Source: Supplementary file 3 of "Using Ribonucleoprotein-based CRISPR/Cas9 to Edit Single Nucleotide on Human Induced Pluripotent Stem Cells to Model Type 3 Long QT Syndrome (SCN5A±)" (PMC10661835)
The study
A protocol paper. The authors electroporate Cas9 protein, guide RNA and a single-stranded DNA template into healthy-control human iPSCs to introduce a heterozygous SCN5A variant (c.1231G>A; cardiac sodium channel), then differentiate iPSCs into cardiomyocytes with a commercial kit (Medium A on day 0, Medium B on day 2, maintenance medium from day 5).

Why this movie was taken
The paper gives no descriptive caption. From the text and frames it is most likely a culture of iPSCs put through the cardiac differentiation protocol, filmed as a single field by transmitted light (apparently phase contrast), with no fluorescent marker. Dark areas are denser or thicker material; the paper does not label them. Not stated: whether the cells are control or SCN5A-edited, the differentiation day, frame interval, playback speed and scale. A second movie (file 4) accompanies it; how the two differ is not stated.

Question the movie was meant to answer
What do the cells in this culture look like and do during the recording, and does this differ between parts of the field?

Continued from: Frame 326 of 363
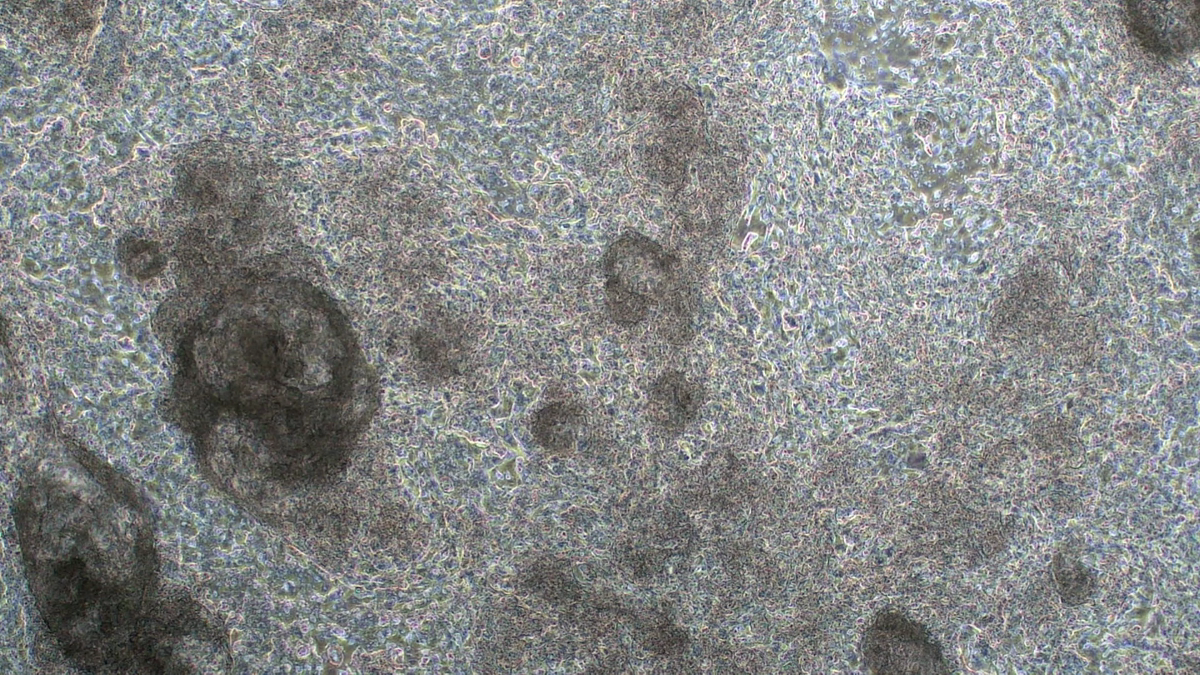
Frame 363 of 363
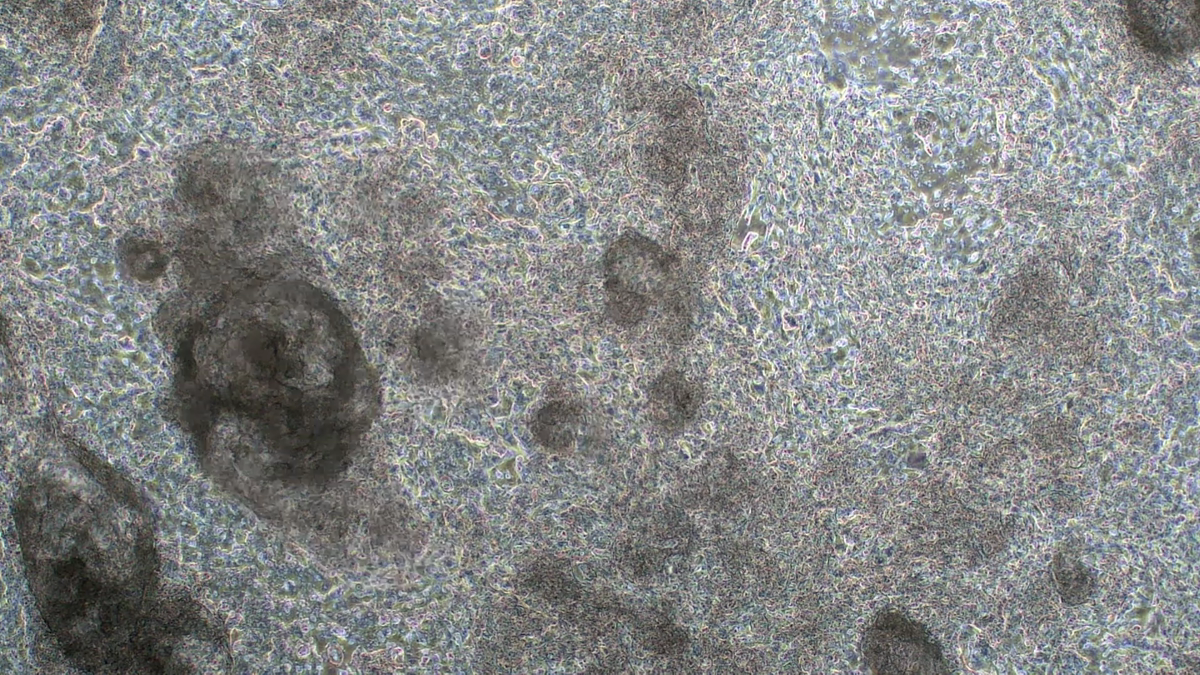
The tissue ends the recording as it began, launching another contraction from rest. It beats near frames 329 and 346, rests through 361, and at 363 is moving again. The final picture catches the order once more: the foot of the large mound has nearly completed its movement and the upper lobe most of it, the large mound less than half, the two-lobed mound about a third, and the dense sheet beyond it almost none.

From the first onset to this one there are 22 cycles averaging slightly over 16 frames. The intervals vary by about a frame from beat to beat, so any slowing since the early beats, which averaged just under 16, is within the scatter. A stable pacemaker region remains the likeliest source.

The crowded tissue around and between the large and central mounds thus behaves like spontaneously active, coupled heart muscle. Thickness alone does not predict this: the separate dark mass beside the large mound is as thick but does not move, and the flat, spread cells stay quiet too. Both may be non-cardiac or uncoupled. Mound positions at rest are preserved throughout. Genotype and repolarization need electrical recordings.

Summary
This culture is most likely iPSC-derived heart tissue beating on its own. Cells that reach threshold without outside pacing probably excite coupled neighbours; calcium then shortens sarcomeres, and its removal lets stretched cells and matrix recoil. The first contraction was under way at frame 4, peaked near 7, was half released by 9 and over by 14. The same cycle then repeated to the end.

There are 22 complete cycles with no missed or extra beat, averaging slightly over 16 frames, and a new contraction starts at 363. In each, the crowded sheet draws inward toward two zones, one beside the large mound and one among the central mounds, shrinking locally by about 2 to 3 percent in area. The large mound is carried along with little net shortening of its own, while tissue around the margin is stretched. Shortening is about twice as fast as relaxation. Mounds return to their resting positions, so the shape changes are reversible. Neither sodium-channel function nor genotype can be read from this movement.

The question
The movie answers it partly. The culture is a crowded sheet with thick mounds and thinner areas of flat, spread cells (frame 1). The parts behave differently. The sheet around and between the large and central mounds contracts on every beat, and a separate dense patch beyond the central mounds moves weakly with each beat, slightly later. The flat, spread cells, the separate dark mass beside the large mound and the dark mounds at the edges of the field stay essentially still, so density alone does not mark beating tissue.

It does not show which cells are cardiomyocytes or how much of each region's motion is active. A thick mound could also shorten in depth without this view showing it. Absolute rate, electrical behaviour and genotype remain unknown.

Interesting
First, each beat has a fixed order. The tissue at the foot of the large mound and its upper lobe move first, then the large mound, the two-lobed mound and finally the dense sheet beyond it, over one to two frames (frames 51, 196, 246 and 363). The same order recurs in all 12 beats caught partway, with early local shrinkage around the large mound. A pacemaker region there with slow conduction outward is the likeliest cause, though pulling contributes. I have moderate to high confidence in the order and moderate confidence in conduction. Fast calcium imaging with contraction blocked by blebbistatin would separate the two.

Second, the separate patch stays still until the main tissue is nearly fully contracted, then moves in every beat, although much of the tissue between hardly moves. Thin electrical bridges could link it, which would argue against simple dragging; weak strain passed through the sheet is the alternative. My confidence in the delay is high, in its cause moderate. Calcium imaging across the gap, with staining for troponin T and connexin 43, would test it.

Third, relaxation does not simply follow the order of onset: the dense sheet starts last but lets go among the first, while the two-lobed mound and the pair below it stay gathered longest. Regional differences in action potential duration or calcium removal could cause this, as could the pull of neighbours. My confidence in the pattern is fairly high, in any cause low. Voltage and calcium imaging of the same field would show whether repolarization differs between regions.

